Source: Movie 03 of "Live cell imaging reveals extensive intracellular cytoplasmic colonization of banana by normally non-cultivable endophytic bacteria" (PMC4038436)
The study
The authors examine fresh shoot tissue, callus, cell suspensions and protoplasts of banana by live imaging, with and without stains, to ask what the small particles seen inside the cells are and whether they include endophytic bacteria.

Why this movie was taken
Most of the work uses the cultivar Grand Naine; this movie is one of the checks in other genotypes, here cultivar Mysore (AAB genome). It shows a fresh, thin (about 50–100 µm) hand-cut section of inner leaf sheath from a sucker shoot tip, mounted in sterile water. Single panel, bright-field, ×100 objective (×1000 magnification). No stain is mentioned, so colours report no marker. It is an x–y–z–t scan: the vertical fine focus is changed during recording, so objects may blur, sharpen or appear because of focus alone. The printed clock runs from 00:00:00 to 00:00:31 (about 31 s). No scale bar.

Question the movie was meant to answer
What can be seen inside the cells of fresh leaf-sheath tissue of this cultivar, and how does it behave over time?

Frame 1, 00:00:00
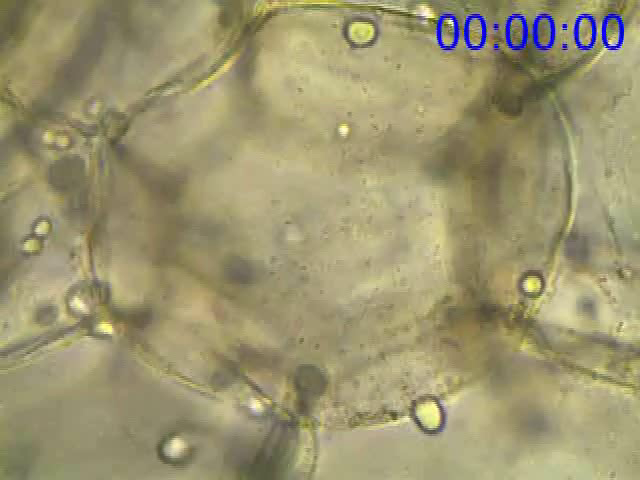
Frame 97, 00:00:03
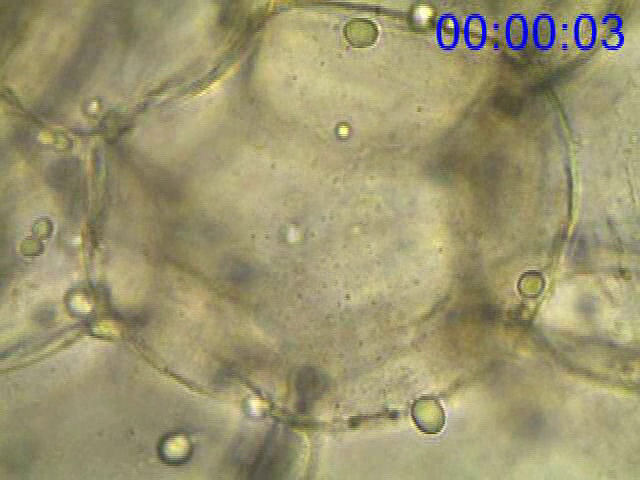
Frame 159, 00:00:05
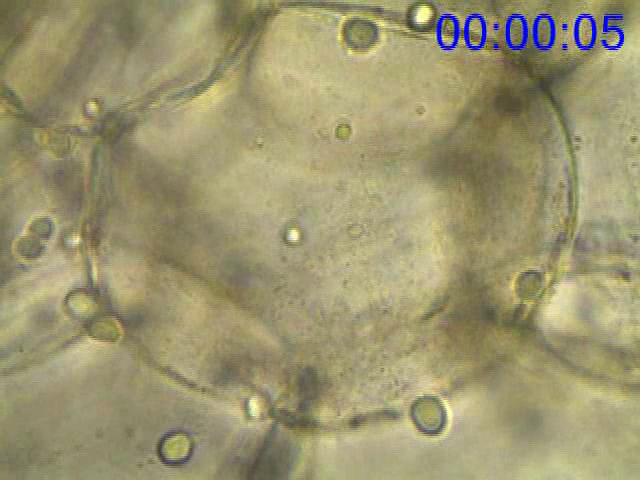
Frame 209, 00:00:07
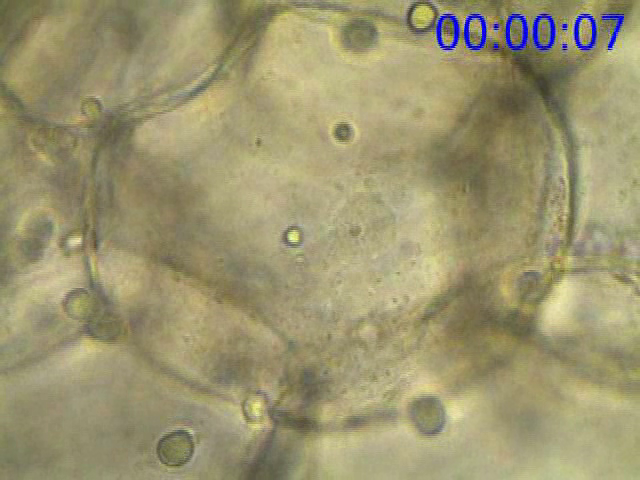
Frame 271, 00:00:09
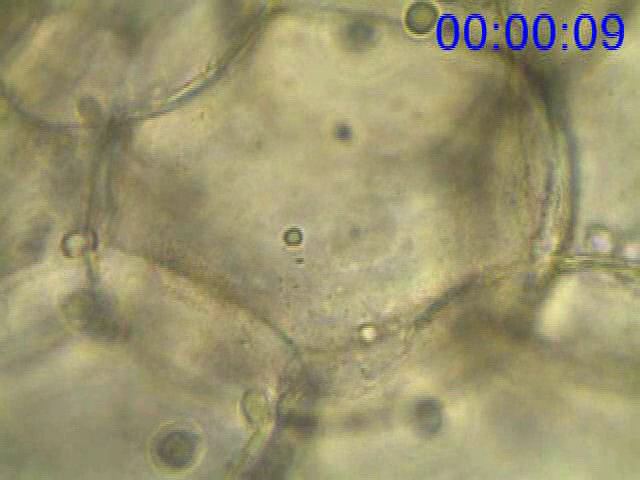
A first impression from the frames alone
Adjoining cells differ: particles wander in one and are held in the next. Seen: particles in the right-hand neighbour keep their places in every focus pause, while mid-cell dots go more than twice as far per second. Both cells belong to one section, so drift or vibration cannot explain it. Inference: the central cell may have been opened by cutting or lost its cytoskeleton while the neighbour stayed gelled, or the neighbour is being imaged in cortical cytoplasm and the central cell in its lumen. If this follows cell integrity, particle motion would report damage more than bacterial activity. The notes cite a later survey linking visible motion to cell disruption.

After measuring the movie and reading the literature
Specks wander in one cell, stay put next-door
In one fresh slice of banana leaf sheath, most tiny specks in one cell jitter freely while most specks strung along strands in the cell beside it hold still, a kind of cell-to-cell difference the authors already reported and linked to cutting or disturbance of cells.

The cause cannot be tested in this movie: there is no membrane or viability marker, no puncture, and no known depth within each cell. What is seen is one pair of adjoining cells that differ, in 3 of 3 tracked focus pauses.

The field does not drift. In the last pause 132 of 162 tracks in the central lumen wander clearly and 3 are held; on the strands of the right-hand cell 31 of 47 are held and 6 wander. Median squared displacement over half a second is 12.6-14.7 square pixels against 0.55-1.0, with contrast matched. Changing the linking rule leaves the gap in place. These are tracks at about 134 and 32 sites, not independent particles. Central displacement grows nearly in proportion to time, as random wandering would.

Several measurements go against a simple loose cell beside a gelled one. The held specks lie on beaded strands, and some may be fixed texture. Specks off the strands in the same neighbour are intermediate (2.25; 10 of 22 held). A looser linking rule makes 11 of 49 strand tracks appear to move. In one pause 7 of 27 tracks in the lower-right cell move, the upper-left cell is intermediate, and the lower-left offers a single track, which moves. The central cell itself is mixed in its lower strip, 41% held and 41% free. Movie 5, the one repeat among five opened, shows the same: granules in one cell are held (0.9), the next lumen is free (13.8), but that second cell's rim is as still as the first (0.82), and a third lumen is mixed.

The best reading is that most central specks are suspended in fluid while most specks on the neighbour's strands are attached. That is inference, and the two cells may simply have been sampled in different compartments. Opening of the central cell by the razor is possible, about as likely as compartment sampling. Motion need not mean a burst cell: in lace plant, organelles jiggle in the vacuole of dying cells and stop after the vacuole membrane ruptures. Nothing here separates bacteria from plant particles.

The source paper already reports the phenomenon in the paragraph citing this movie: mobile units vary between cells, cut or disturbed cells show them in abundance, others are static, and gentle pressure sets static granules moving. Its figures, all opened, are stills and show no mobility. Later papers from the same group repeat it. Only the numbers for one pair of cells are added, so interest is low. A viability dye, depth matching and deliberate puncture of a quiet cell would test the cause.

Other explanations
1. Compartment sampling alone (strand or cortex on the right, lumen in the centre): about 0.45. For: beaded strands, mixed mobility within a cell. Against: lower-right and left neighbours are also mostly held (28/37 and 25/37 below 2 px2), though their compartments are unknown too. 2. Different objects (fixed texture, wall-adhering debris or membrane on the right): about 0.15. For: static maxima could be texture. Against: discrete beads are visible. No stain to settle it. 3. Bacteria present or active in one cell only: about 0.05. The near-proportional MSD needs no swimming, but non-swimming bacteria would diffuse the same way, so it does not exclude bacteria. 4. Tracking bias: about 0.03. The gap survives contrast matching and three linking gates. 5. Drift, vibration or focus: about 0.01. Rivals overlap and need not sum to one.

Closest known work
Nearest: PMC4038436 (source; passages and all figures opened): same cell-to-cell difference, same link to cut or disturbed cells, pressure as a release test; no tracking. New here: only the displacement numbers for one pair of cells, and held and free specks within one cell. PMC8967353 (2022, passages opened): intact cells have particles along the plasma membrane or on organelles, 'cell disruption appeared a necessity' for detecting motility, and cytoskeleton disruption is suggested; other species, read as bacteria. PMC7912260 (2021, passages opened): not all cells in a cluster show motion, pressure induces it in static cells; cell cultures. PMC3466136 (lace plant, passages opened): organelle aggregates show Brownian motion in the vacuole of dying cells, stopping after tonoplast rupture; developmental death, no cutting, and a caution against 'motion means broken cell'.

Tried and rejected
Drift and focus change: rejected. Low contrast or linking gate as the source of the gap: rejected. 'Neighbour entirely still': not upheld, 6/47 strand tracks and 2/22 off-strand tracks exceed 6 px2. 'Central cell entirely mobile': rejected, lower strip mixed. 'Every other cell is held': not upheld, upper-left intermediate, lower-left has one moving matched track. Pauses 281-319 and 597-617 were mapped but not tracked: wall focus changes in the first, the second is short. A free-lumen comparison in the right neighbour could not be made. My earlier statement that few free specks appear there at any pause is withdrawn, since only three pauses were tracked. No micrometres: no scale bar. Searches found no separate paper measuring adjoining cut and uncut cells.

